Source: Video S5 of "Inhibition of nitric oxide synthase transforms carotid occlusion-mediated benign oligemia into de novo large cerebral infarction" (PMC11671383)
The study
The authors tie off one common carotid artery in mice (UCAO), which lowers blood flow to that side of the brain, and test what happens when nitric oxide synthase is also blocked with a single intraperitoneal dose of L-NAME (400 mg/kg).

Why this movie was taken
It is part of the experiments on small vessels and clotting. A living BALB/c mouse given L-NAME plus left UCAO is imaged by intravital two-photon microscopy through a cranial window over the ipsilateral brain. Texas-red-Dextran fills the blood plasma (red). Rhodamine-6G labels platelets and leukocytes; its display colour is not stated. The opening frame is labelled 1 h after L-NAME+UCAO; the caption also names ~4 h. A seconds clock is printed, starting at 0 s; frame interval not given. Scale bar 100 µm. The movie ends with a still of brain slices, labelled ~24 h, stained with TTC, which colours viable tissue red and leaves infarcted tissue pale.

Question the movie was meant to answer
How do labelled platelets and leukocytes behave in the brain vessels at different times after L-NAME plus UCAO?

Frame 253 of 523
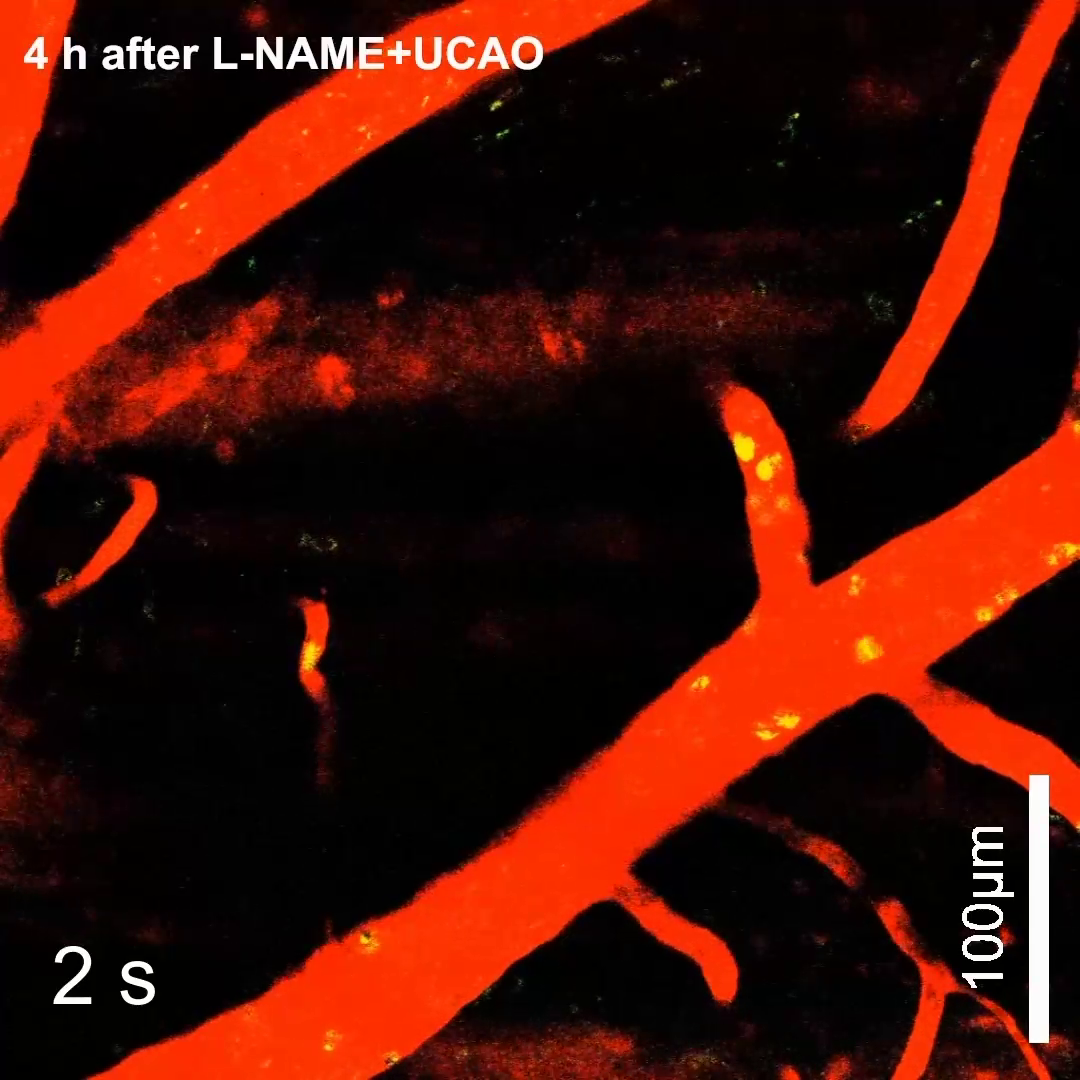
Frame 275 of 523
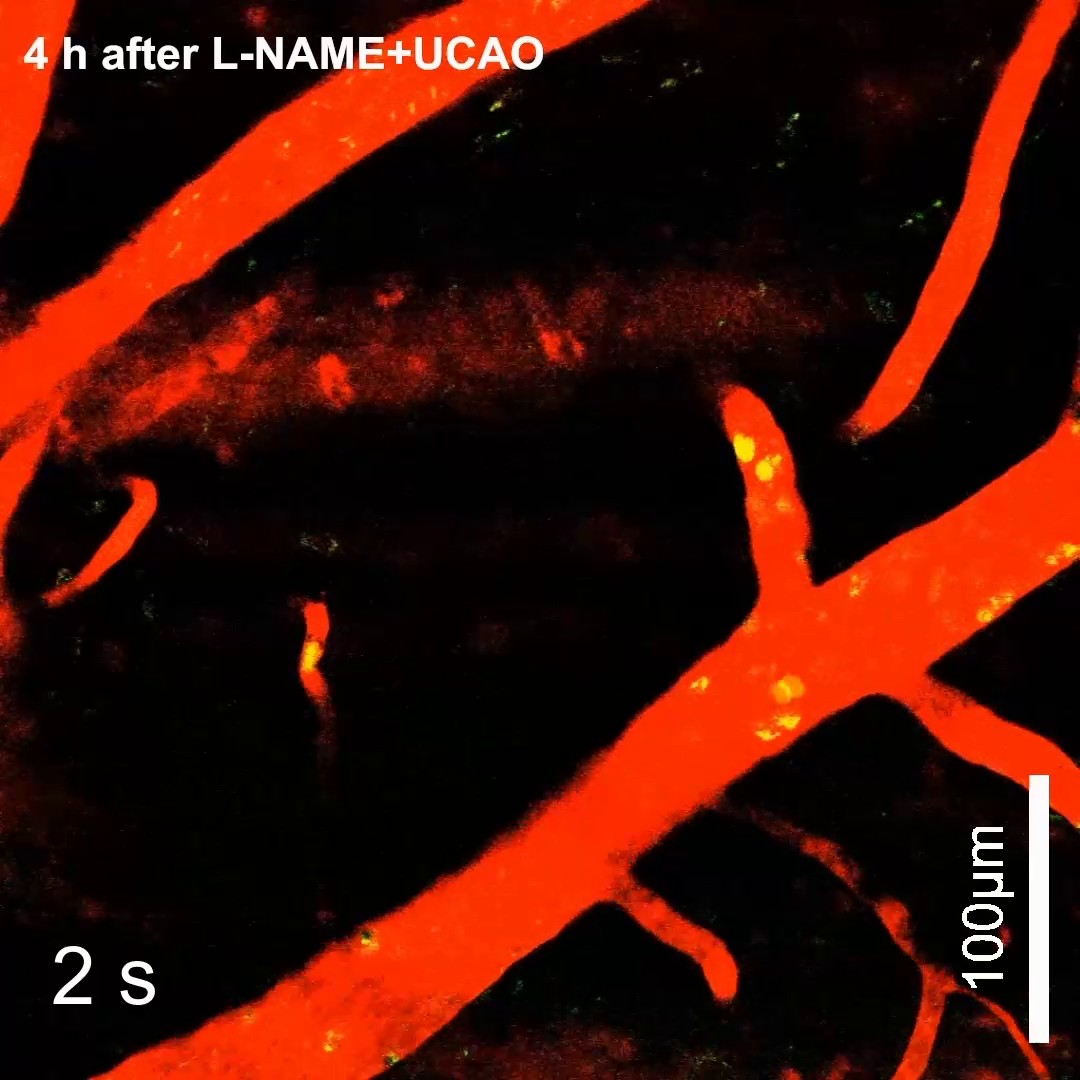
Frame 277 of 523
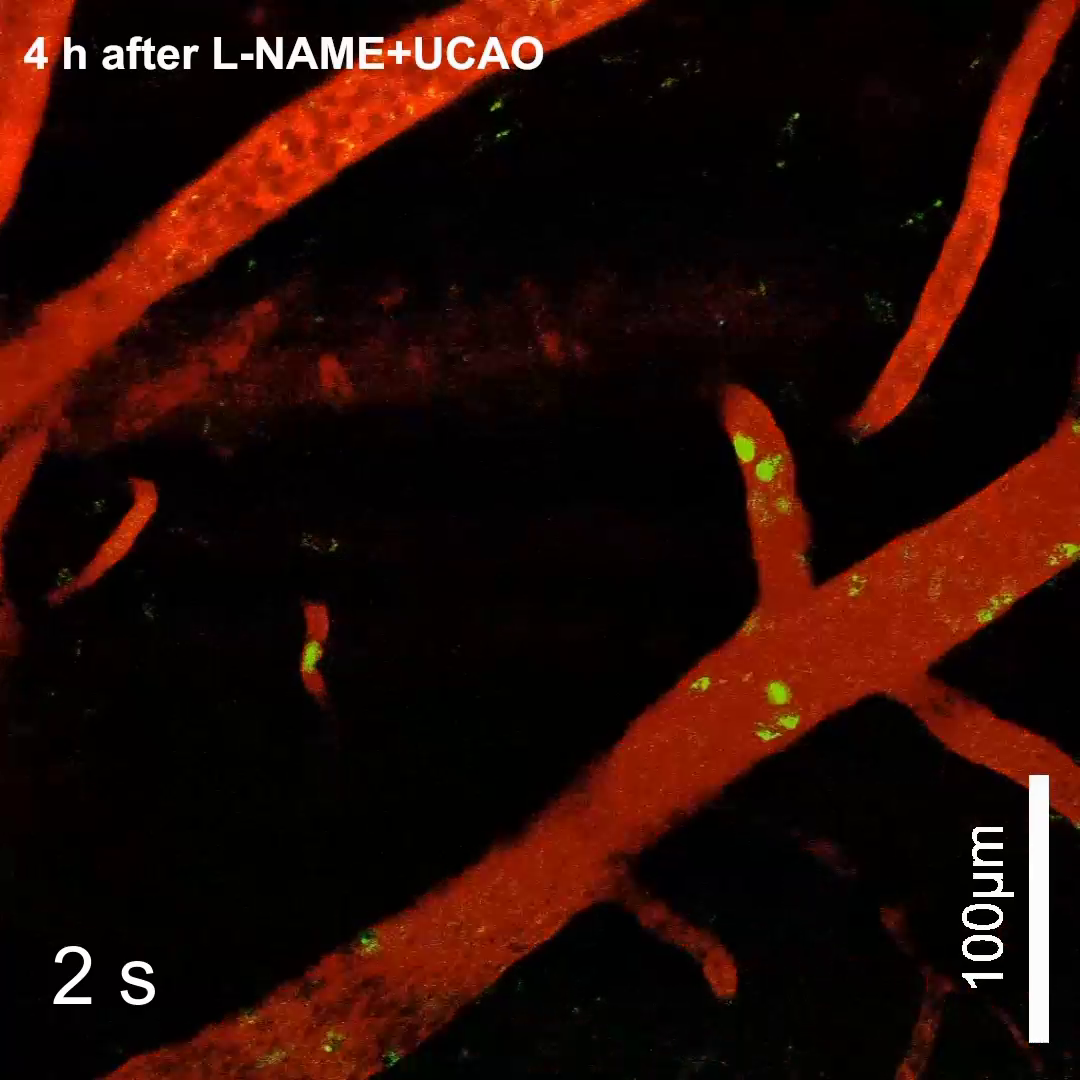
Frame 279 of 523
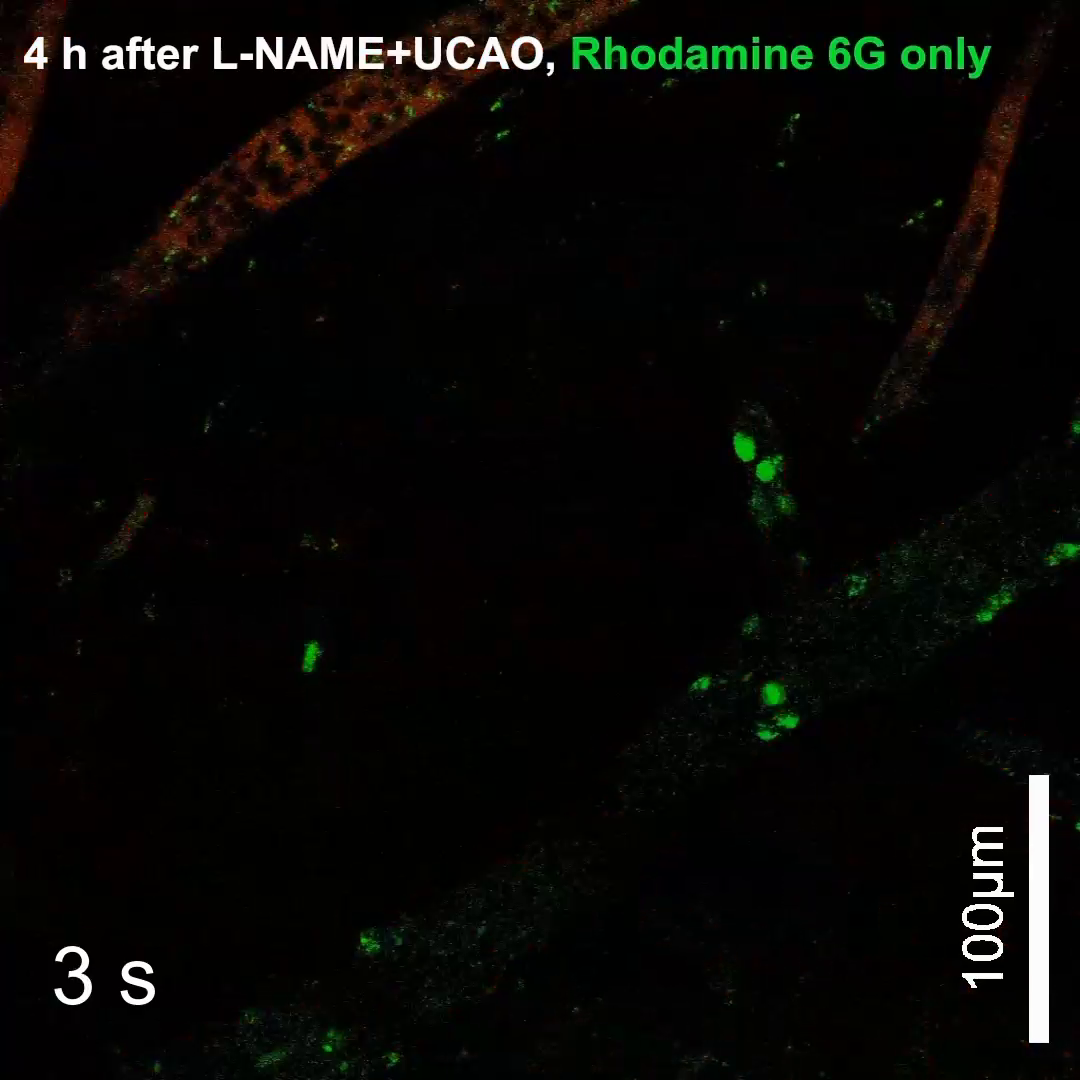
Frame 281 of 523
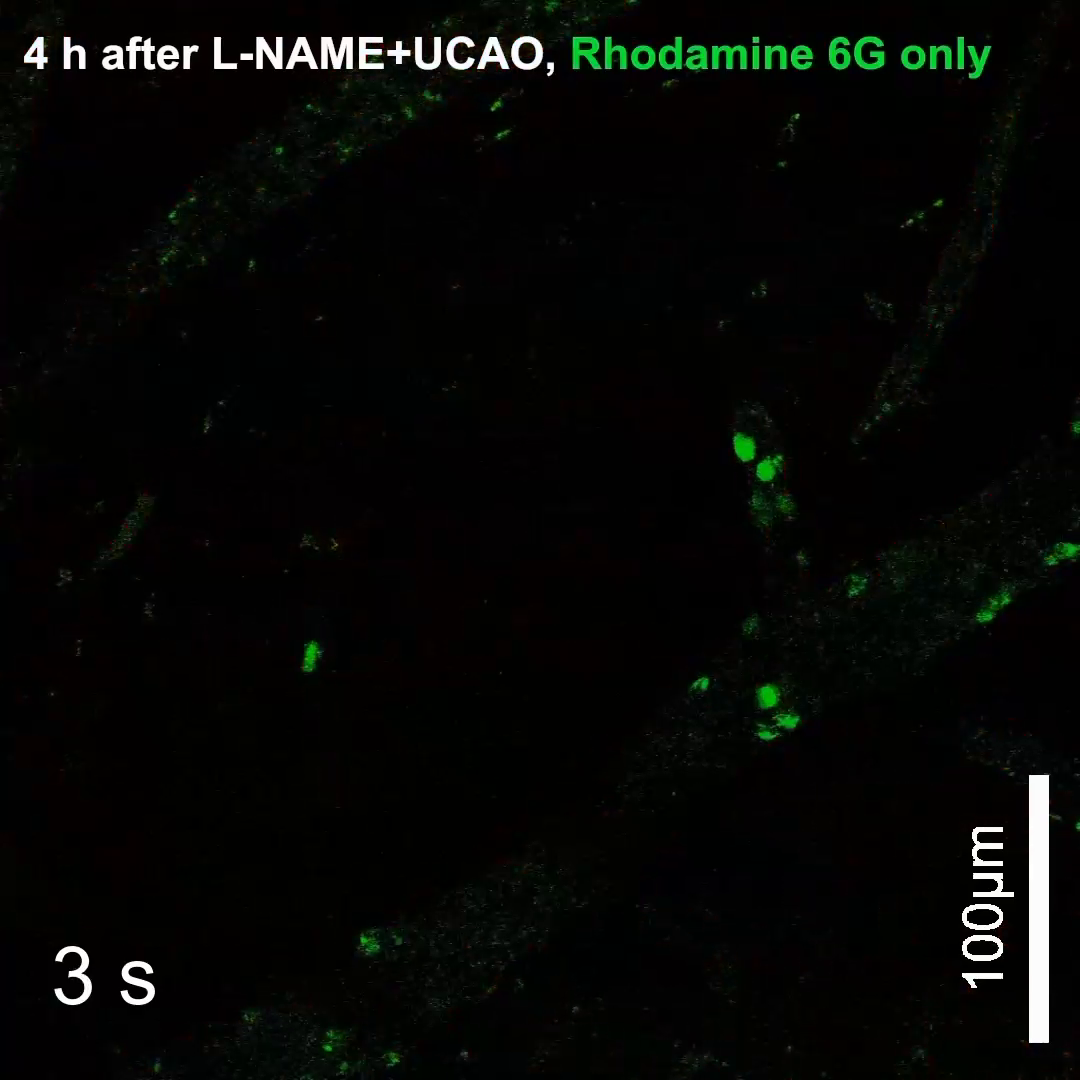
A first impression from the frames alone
The blood column in one surface vessel nearly halts and reverses while the nearby trunk still flows fast. Seen: small labelled specks in the upper vessel drift together at about 30-50 µm/s, nearly stop, then return the opposite way, reaching about 35 µm/s. Cells in the trunk meanwhile cross in about a tenth of a second. When the dextran display dims, the upper vessel shows sharp, crowded, round red-cell gaps, as expected in nearly still blood. Inference: this vessel may lie between two competing inflows, such as a collateral watershed made unstable by carotid ligation and loss of nitric oxide. A collapsing inflow or slow vasomotion could also do this. To-and-fro flow is not covered by the background and would produce low-flow injury without any clot.

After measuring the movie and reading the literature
Blood in one brain surface vessel runs backwards
Four hours after one neck artery was tied and nitric oxide production was blocked, blood in one mouse brain surface vessel slowed to a stop and then ran backwards within seconds, and one vein branch in another movie of the study did the same while a nearby artery was narrowed and reopening.

Blood in one 30 µm surface vessel really does stall and turn round in this movie: one vessel, one reversal. What causes it cannot be tested here, because the vessel's type and ends, blood pressure, respiration, and sham or single-treatment controls are all missing.

Specks at 4 h drift towards upper right at about 26-45 µm/s, stop just after 1 s, sway once, and from about 2.1 s run the other way, reaching roughly 35-60 µm/s. They are followed through the turn, at core and edges, across the cut between merged and Rhodamine-only footage. Landmarks stay within 1 µm. Aliasing, tissue motion and a reversed clip are unlikely. Late speeds are less certain. Two other vessels look slow and one-way, though automated tracking supports this weakly. 'Fast trunk' rests on one freed leukocyte covering about 53 µm in about a tenth of a second. At 1 h no slow specks can be tracked in the same vessel.

The first reader suggested an arterial watershed. That remains possible, but another movie points towards veins. In Video 4, one of four segments, the upper limb of a venule, slows as a nearby arteriole narrows, stops at 76-77 s with the arteriole at 15.4 µm, runs backwards until about 88 s, and moves forward again after about 91 s; venule width stays 29-30 µm. A cell in that venule's trunk keeps one direction meanwhile, so blood seems to be redistributed between branches. Against a simple constriction story, the fastest backward flow comes as the arteriole re-dilates, early forward speeds have low correlation, and the footage jumps from 4 to 69 s.

For the main movie, venous identity is inferred from a nearly constant width between 1 and 4 h, while the paper shows arterioles narrowing. This is weak: few sections were measured at 1 h, the presumed venous trunk itself goes from 38 to 34 µm, no constricting vessel was found in view during 0-3 s, and this vessel lacks the adherent cells of the trunk.

Video 6 cannot test the point. Whether Video 4 and this movie are different mice is not stated.

The paper reports constriction, sluggish then restored flow, and adhesion; no reversal was found in the passages read or in Figs 5 and S7. Figs S8 and S9 were read only as legends. Sustained reversal in pial arterioles after arterial occlusion is known (PMC7067739). Eight searches found no seconds-long venular reversal around arteriolar spasm; closed literature was not reached. I score it as a real, apparently unreported case of a familiar low-flow phenomenon: two events in two movies. Line scans of an arteriole and its venules together, with pressure and respiration recorded in sham and single-treatment mice, would settle it.

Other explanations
1. Arterial watershed/collateral with two competing inflows (first reader): about 0.25. For: retrograde flow in pial arterioles after occlusion is known (PMC7067739); no adherent leukocytes are seen in this vessel, unlike the trunk. Against: nearly constant width from 1 to 4 h; the Video 4 repeat is in a venule. Untested: the vessel's ends lie outside the field.
2. Systemic, breathing or outflow pressure swings (including partial outflow block or window pressure): about 0.2. For: no pressure or breathing record with these movies. Against: 2 of 2 other readable vessels look one-way, and the turns are irregular; both points are weak over 6 s.
3. Sampling alias: <0.03. Specks are followed through zero speed at r up to 0.9.
4. Tissue motion or focus drift: <0.02.
5. Reversed or looped clip: <0.03; rebound, continuity across the cut, and other cells keeping direction argue against it. Clock taken as real time from the legend; acquisition interval not given.

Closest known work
Nearest opened: PMC7067739 (passages read): two-photon line scans show reversed flow in rat pial arterioles after distal MCA occlusion. Same: direction change in surface vessels in ischemia. Different: sustained collateral flow in arterioles. Left as new: a seconds-long stall and reversal, in one case in a venule and alongside a nearby arteriole's constriction and re-dilation.
PMC8395146 (opened for reversal terms, no match; abstract): pial microvasospasm and leukocyte plugging after SAH in mice.
PMC5622169 (abstract only): slow flow oscillations in rat pial arterioles and venules under bilateral carotid occlusion by laser speckle; the abstract does not mention direction.
PMC11526934 (abstract only): pial arteries, veins and leukocyte adhesion after MCA stroke.
PMC8818753 (abstract only): leukocyte adhesion in venules after MCAo.

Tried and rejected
Whole-strip cross-correlation locked on the printed title (r 0.99 at zero shift); repeated without it. Correlation in fast vessels locks at zero shift, probably from video compression and stuck cells, so no speeds were taken for the trunk or for 1 h. Texture persistence barely separates upper vessel from trunk (0.74 vs 0.57 at one image), so it is not used. The 1 h upper right vessel already has dark gaps drifting slowly one way, so slow flow is not specific to 4 h. In Video 4 automated speeds after 92 s mostly read zero; the forward return is read from the kymograph, with a +3 window at 93.5 s. Video 4 tissue shift is up to 2.4 px, small against arcs of tens of pixels.

